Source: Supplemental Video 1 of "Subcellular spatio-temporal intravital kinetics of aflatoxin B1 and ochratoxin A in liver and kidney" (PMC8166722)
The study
The authors use two-photon microscopy in anaesthetised mice to follow two naturally blue-fluorescent mycotoxins, ochratoxin A (OTA) and aflatoxin B1, in the intact kidney and liver after injection into the tail vein.

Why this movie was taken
It follows OTA in the exposed left kidney of a male mT/mG reporter mouse, whose cell membranes all carry td-Tomato (red). Blue is the auto-fluorescence of OTA; a few seconds were recorded before injection to get baseline tissue auto-fluorescence. The same mouse received two intravenous bolus doses of OTA (10 mg/kg body weight each), given in the paper as at minutes 0 and 29. The compartments the authors distinguish are glomerular capillaries, Bowman's space, and the lumen and epithelial cells of proximal and distal tubules; they are not labelled in the first and last frames. Single panel; printed clock from 0.0 to 82.7 min over 396 frames. Scale bar 50 µm.

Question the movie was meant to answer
Where in the kidney tissue does the OTA signal appear after each injection, how does it change over time, and do the two doses differ?

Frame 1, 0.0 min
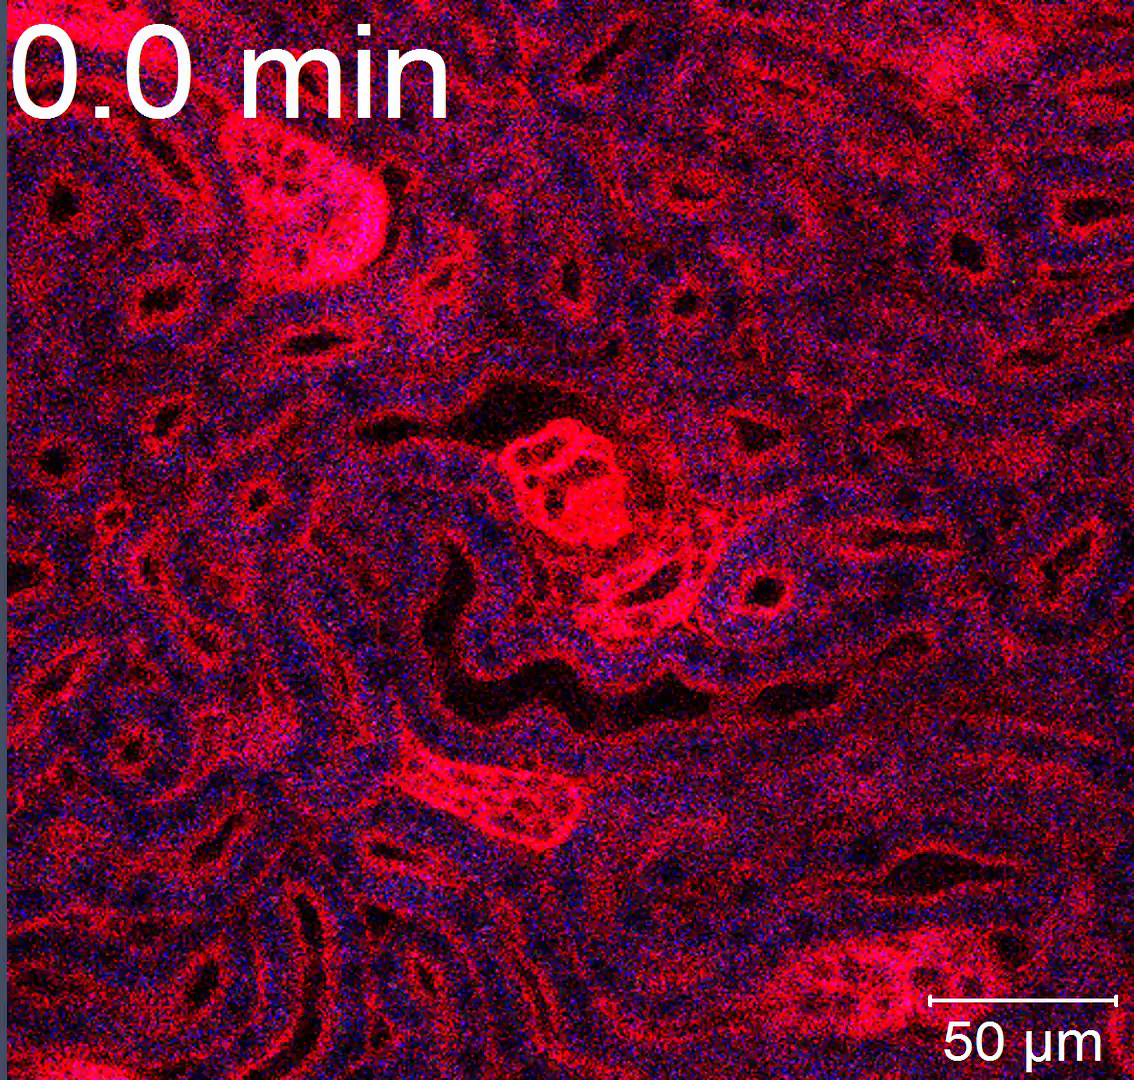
This living kidney cortex is a filter coupled to a set of transporting tubes. Blood passes through glomerular capillaries, filtrate enters Bowman's space, and proximal then distal tubules modify it while exchanging solutes with the capillaries around them. Ochratoxin A binds albumin very tightly, so from other work little of it should be filtered freely. Proximal cells can instead take it from blood through basolateral organic anion transporters (OAT1 and OAT3), and tubules can also recover it from the lumen. The bolus will test which compartments receive toxin, in what order, and whether a second dose behaves differently.

For now the tissue is at baseline. Membrane td-Tomato outlines many tubules, mostly with narrow slit-like lumens rimmed by stronger signal, probably the membrane-rich brush border of proximal cells. The intensely labelled, looped structure near the centre is probably part of a glomerular tuft, and the dark crescent beside it may be Bowman's space. The winding, wide-open lumen below it could be a distal segment, though this frame cannot settle that. Faint, grainy signal in the OTA channel lies mainly over tubular epithelium, while open lumens stay dark. This is most likely endogenous fluorescence, such as NAD(P)H in mitochondria-rich cells, and sets the background for judging toxin entry.

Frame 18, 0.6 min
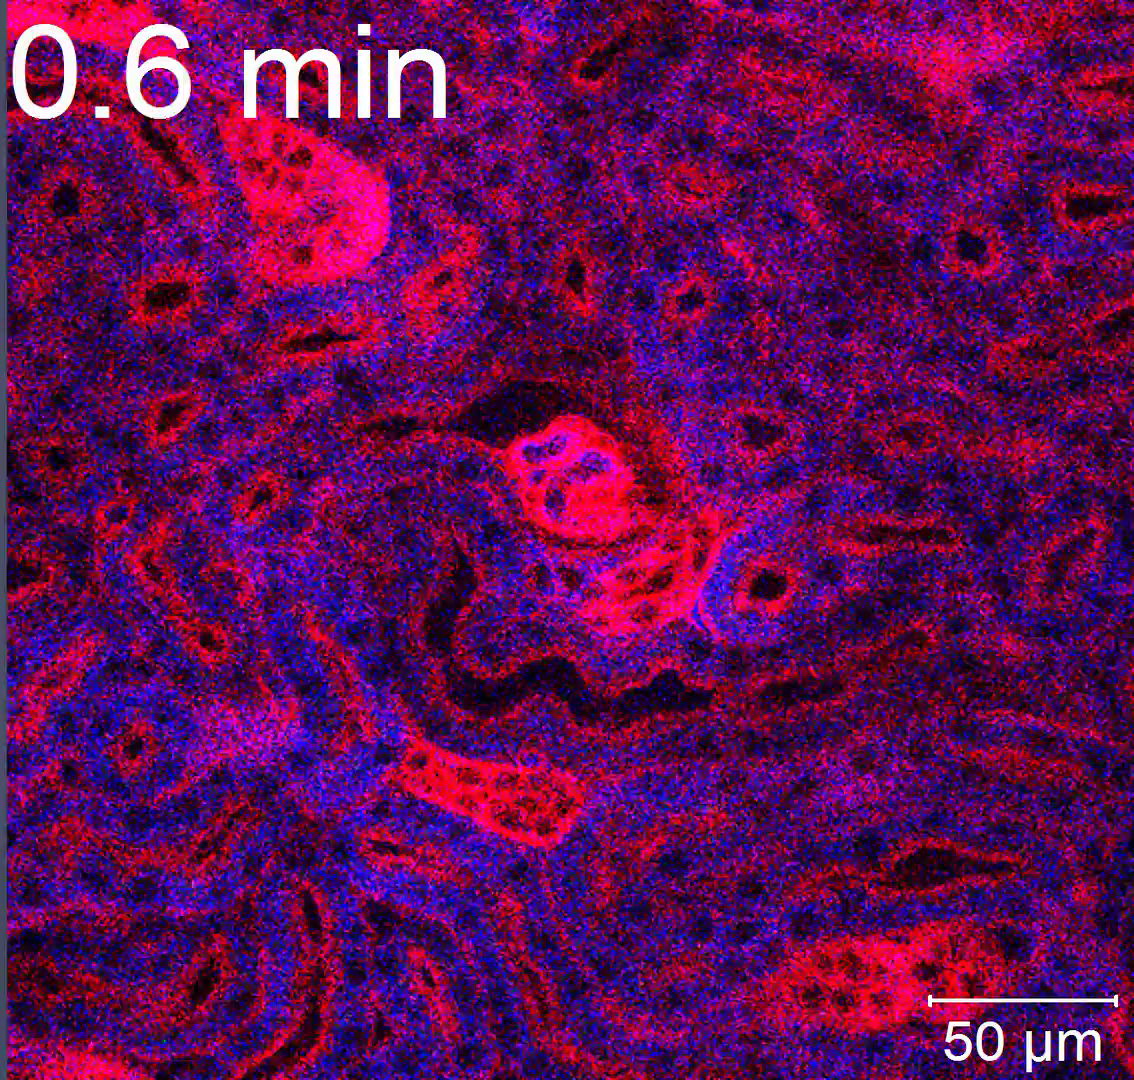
The first OTA bolus passes as a brief pulse from blood into filtrate, and tubule cells begin loading within seconds. OTA brightens the glomerular capillaries and probable peritubular vessels first, near 0.3 min; about 2 s later it is filling Bowman's space and the winding lumen. Over the next few seconds it appears in the lumens of many other tubules, some well away from this glomerulus, then falls by roughly three-quarters or more in Bowman's space and the winding lumen by 0.6 min, probably flushed by fresh filtrate. Albumin binds more than 99% of OTA [PMC9525345], yet did not prevent filtration at first pass; probably the concentrated bolus briefly left enough toxin unbound.

Filling just behind the capillaries makes the winding segment more likely early proximal than distal, as I had suggested, and the other pulsed lumens probably belong to early segments of neighbouring nephrons.

The tubule beside the glomerulus and many others show no such luminal pulse, yet their epithelium is already brightening while their lumens stay dark. That favours uptake from blood, perhaps through basolateral OATs, without excluding apical entry of dilute toxin. Round dark spots within the epithelium are probably nuclei holding less toxin than the cytoplasm.

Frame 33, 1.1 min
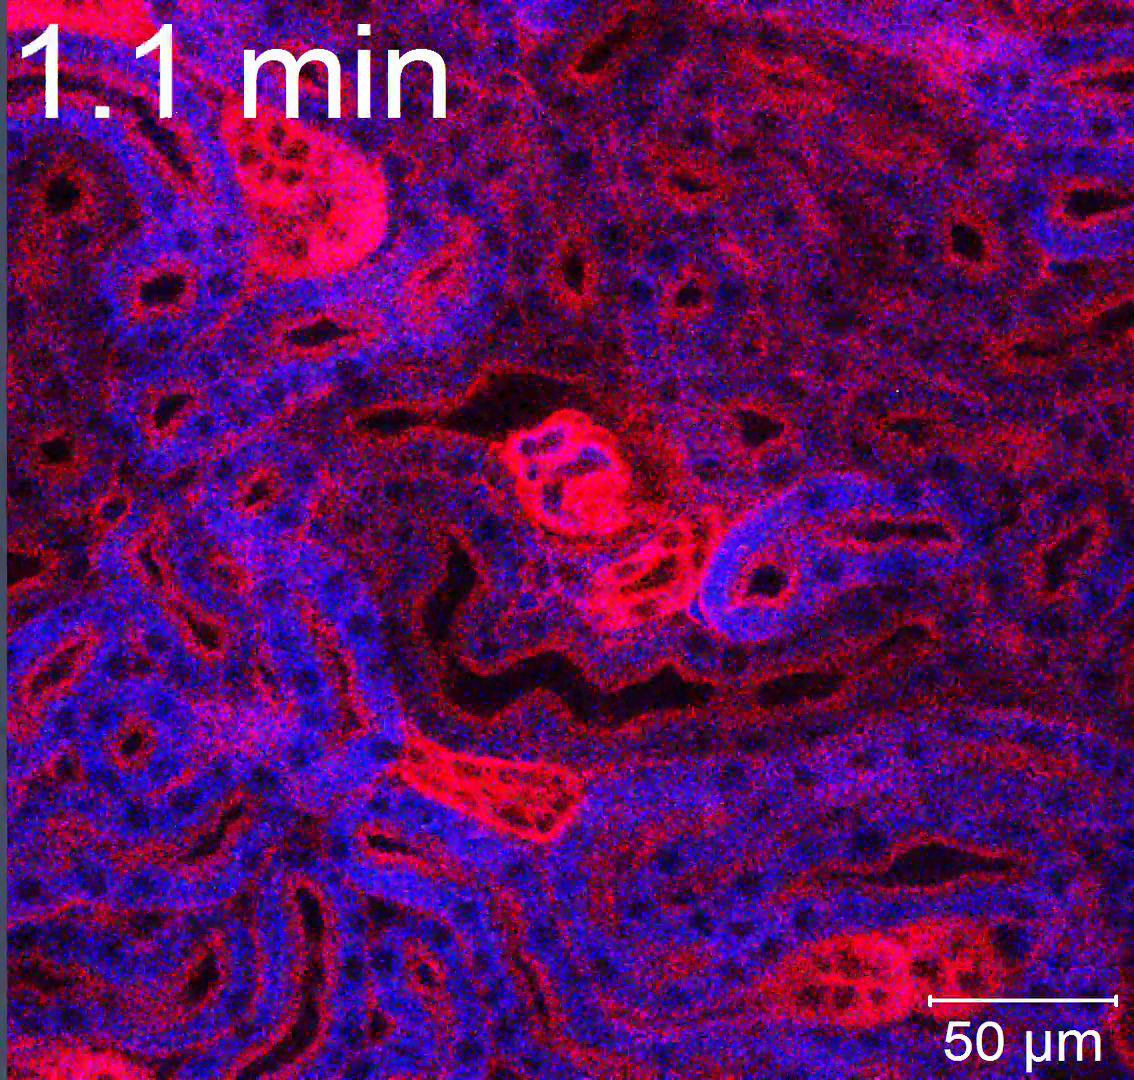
The tubule epithelium is now concentrating OTA, and it does so very unevenly. Between 0.6 and 1.1 min the signal climbs steadily in one set of tubules, while their lumens stay dark and the glomerular capillaries keep only a modest signal, probably albumin-bound toxin. These are the tubules whose lumens carried no filtered pulse, so continued loading strengthens the case for uptake from blood. The tubule curving beside the glomerulus agrees: its outer, basal edge was strongest at 0.6 min, and now much of its wall is loaded, with little signal at the apical rim. Nuclei remain darker than the surrounding cytoplasm.

The winding segment and the other tubules whose lumens did carry the pulse behave oppositely. Their walls brightened briefly with it, were already past their maximum at 0.6 min, and are fading, so that exposure did not produce lasting apical uptake. Transporter levels that differ along the nephron could explain this. In other work, organic anion secretion is strongest in the S2 proximal segment, which fits the winding tube being early S1. In other intravital work too, tubules whose lumens received OTA early took up little, while tubules judged farther downstream loaded strongly, though uptake from the lumen was proposed there [PMC9525345].

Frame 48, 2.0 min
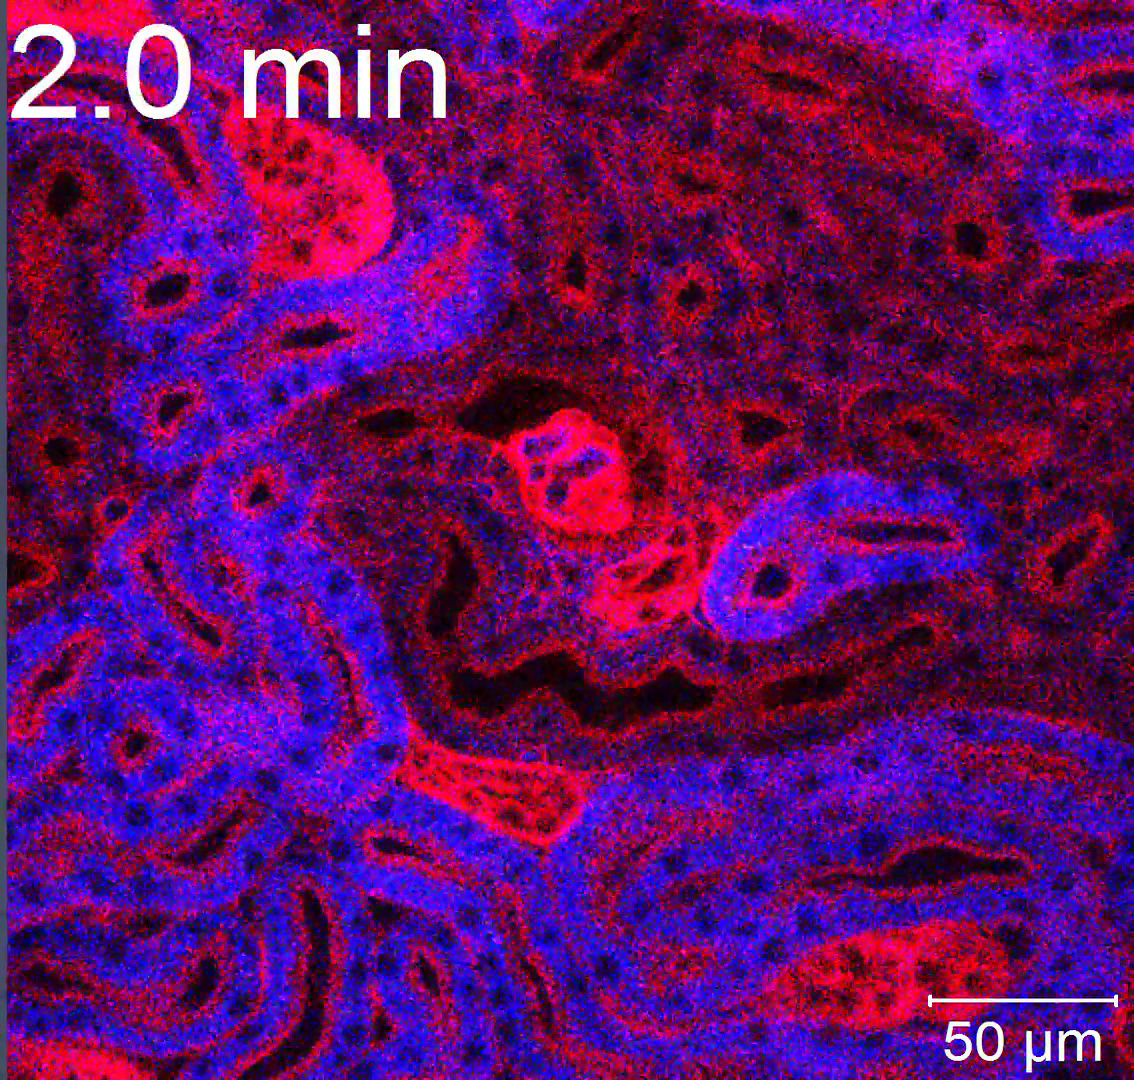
The tubules are now sorting into strong accumulators and weak ones. From 1.1 to 2.0 min OTA builds gradually in the already loaded epithelium, while the winding segment and many tubules around it fade slightly. Accumulators keep gaining while their neighbours lose signal, which fits carrier-mediated concentration better than passive equilibration, although strong intracellular binding could contribute. The weak tubules' early signal was probably a small, reversible load or toxin in nearby capillaries, receding as plasma levels fell.

The loaded tubule beside the glomerulus borders weakly labelled ones, and the boundaries follow individual tubules. That makes unequal regional blood delivery less likely and favours differences between segments in uptake or retention. In that tubule the initial basal bias has largely evened out across the wall, as expected if toxin enters basally and spreads through the cytoplasm.

Glomerular capillary loops still hold some OTA, so plasma can keep supplying the cells. Lumens remain dark: there is no visible sign of secretion yet, though rapid flow could dilute it.

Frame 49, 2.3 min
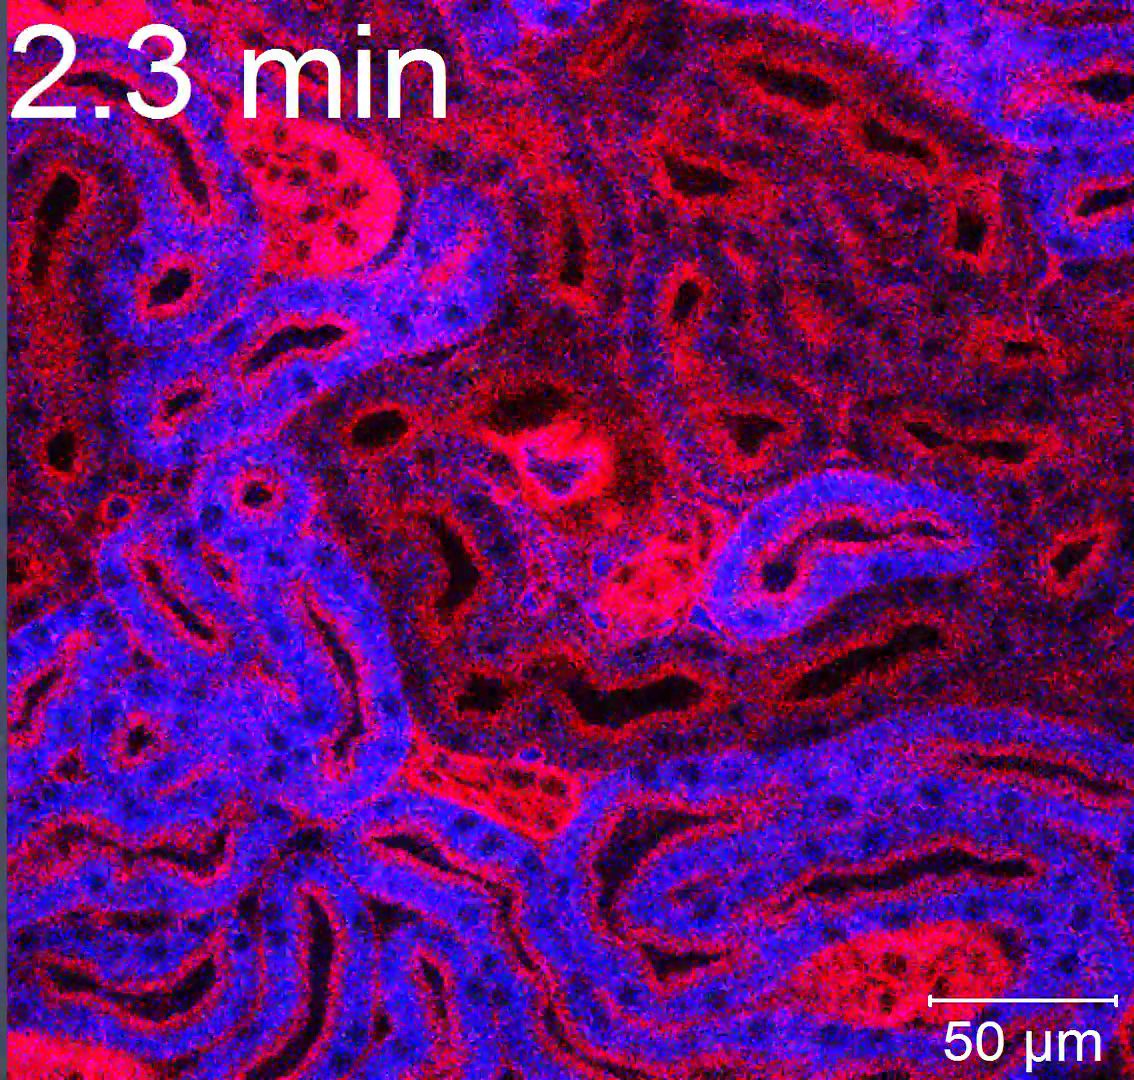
The tubules show no clear change in OTA handling over these seconds. The tissue has probably shifted slightly in depth: the glomerular tuft is cut smaller, the winding lumen is split into separate profiles, and new slit lumens appear together, so their apparent opening is not evidence of a flow response. The new section still separates strong from weak accumulators, showing that the difference extends through the tubule walls. Loaded cells again hold OTA mainly in the cytoplasm, with less in the membrane-rich apical rims and nuclei.

Plasma still carries toxin: OTA marks the tuft's capillary loops and small profiles between tubules, probably peritubular capillaries, including one against the loaded tubule beside the glomerulus. Basolateral supply therefore continues while Bowman's space and tubular lumens stay dark.

The compact profiles with intense td-Tomato and dark nuclei remain poor in OTA. They are probably distal segments, whose folded basolateral membranes would label strongly, and which in other work have little OAT1.

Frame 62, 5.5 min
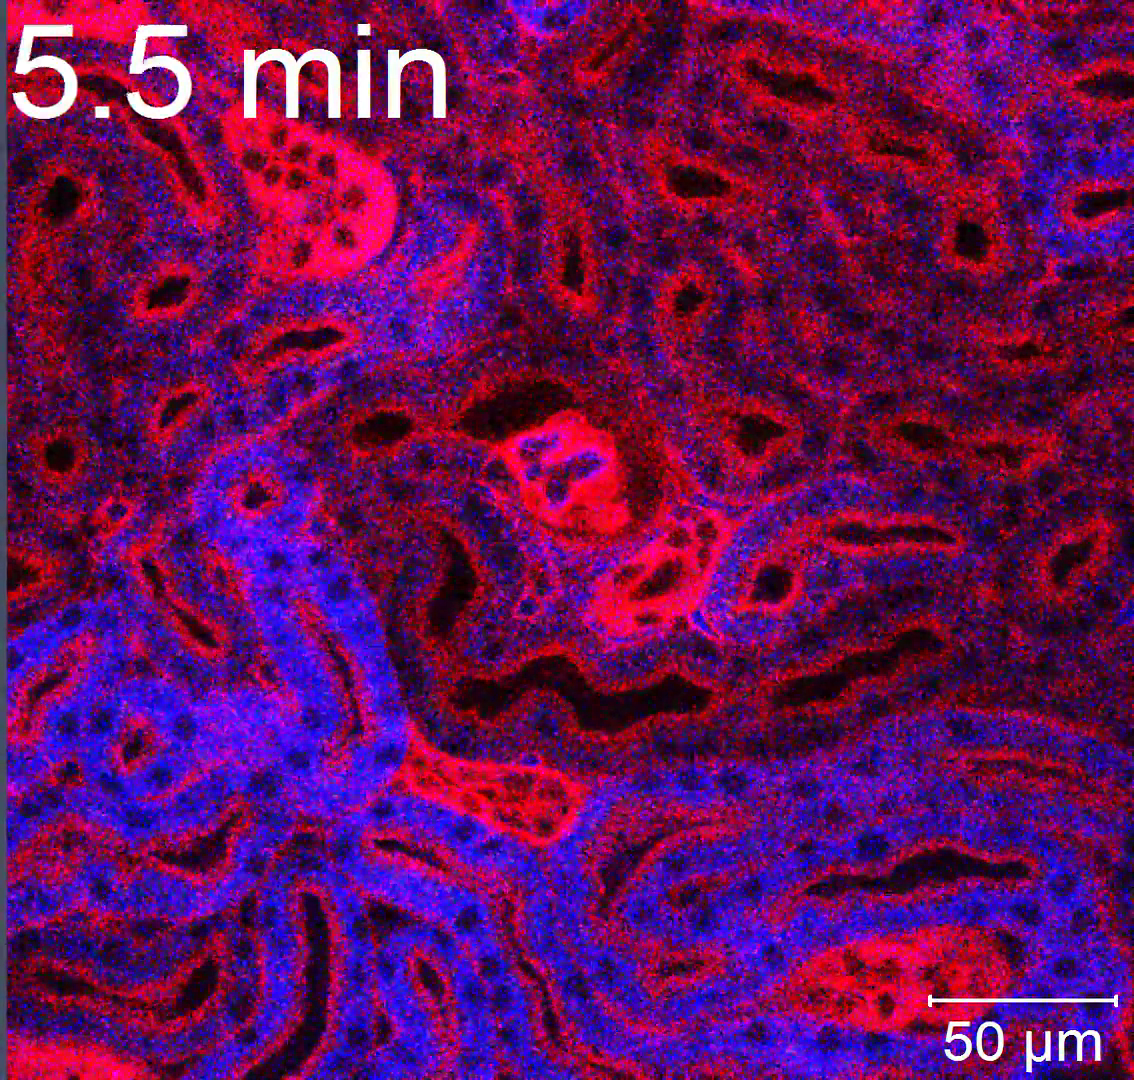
The strong accumulators have passed their peak: OTA now leaves these cells faster than it enters, and tubules differ in how well they hold it. From 2.8 min onward, the tubule beside the glomerulus and those beside the large td-Tomato-rich segment on the far side of Bowman's space fade steadily, some almost to the level of weak tubules. The cluster around the td-Tomato-rich segment below the winding tubule peaks only near 3.3 min and still holds most of its load. Many fading tubules keep recognisable lumens and nuclei and a strong td-Tomato signal, so depth drift or general dimming cannot easily explain this selective loss.

Plasma has not emptied: OTA still marks glomerular capillary loops and thin strands against the fading tubule, probably peritubular capillaries. Net loss despite this supply suggests substantial efflux once uptake slows. Apical secretion is plausible, since Mrp2 and BCRP are listed as apical OTA carriers in kidney [PMC9525345], although in a panel of human carriers only BCRP exported it [PMC12655426]. The lumens remain dark, so strongly diluted secretion and return to blood both remain possible. Segment differences in uptake, efflux or intracellular binding could set retention.

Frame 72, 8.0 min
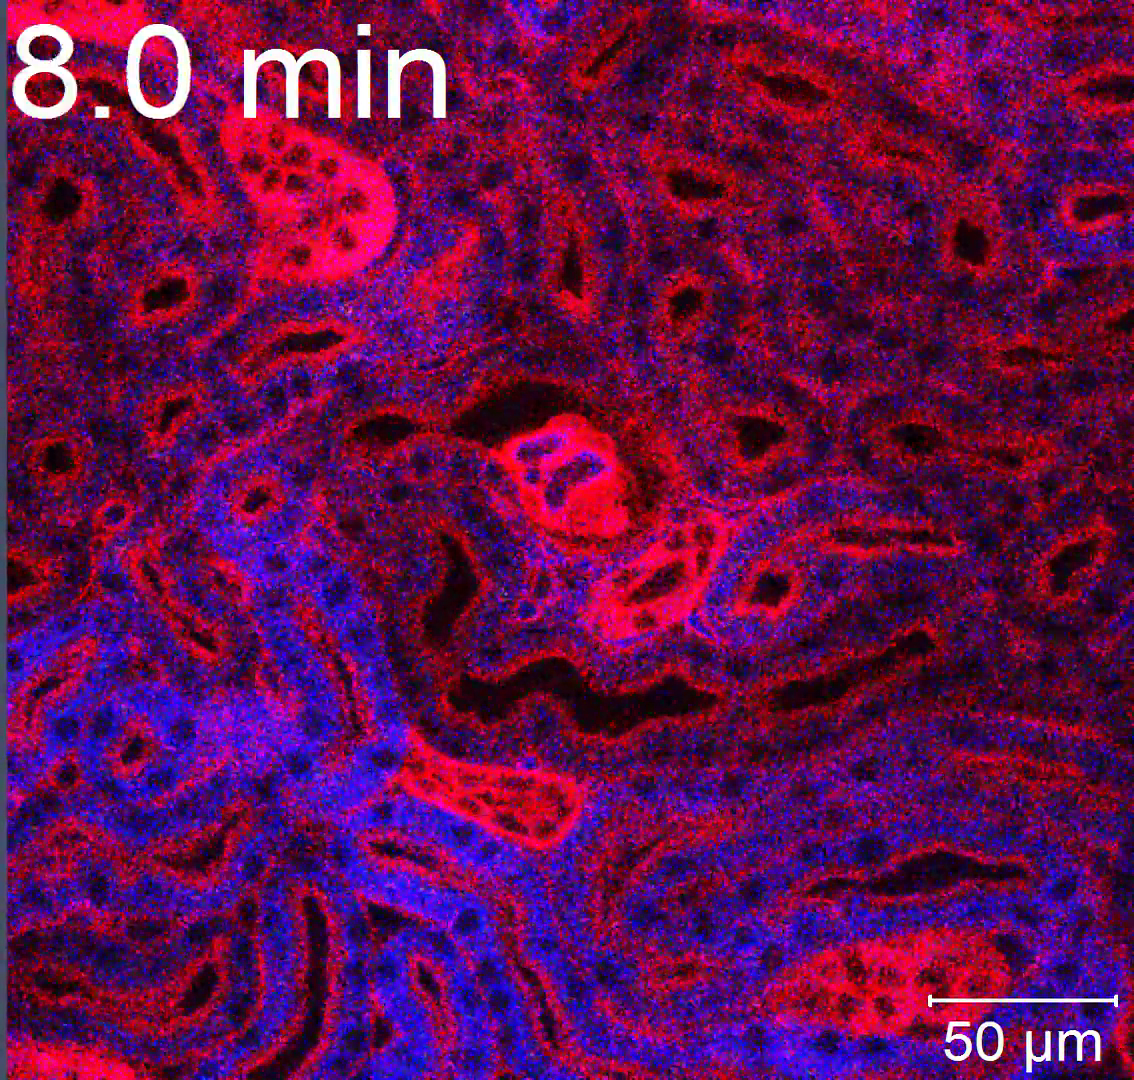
The last strongly loaded tubules are now releasing OTA too, so retention around the td-Tomato-rich segment below the winding tubule was slower washout, not permanent trapping. From 5.5 to 8.0 min their cytoplasm dims gradually without a sudden step, and at different rates. The long tubule below the winding segment loses over a third of its remaining signal above baseline, the long tubule leading to the td-Tomato-rich segment about a quarter, and the epithelium along that segment's other side only about a tenth. The weak accumulators, already near their floor, change little.

Blood behaves differently: OTA persists in glomerular capillary loops and small vessels beside the tuft, while Bowman's space stays dark. This fits a long-lived, albumin-bound plasma pool that is barely filtered. Cells are losing toxin despite that supply, probably because little free OTA is available to the OATs and efflux exceeds uptake. Photobleaching could contribute, since flowing plasma is replenished and stationary cells are not, but it should not spare one neighbour so strongly. Lumens remain dark, leaving the exit route unresolved.

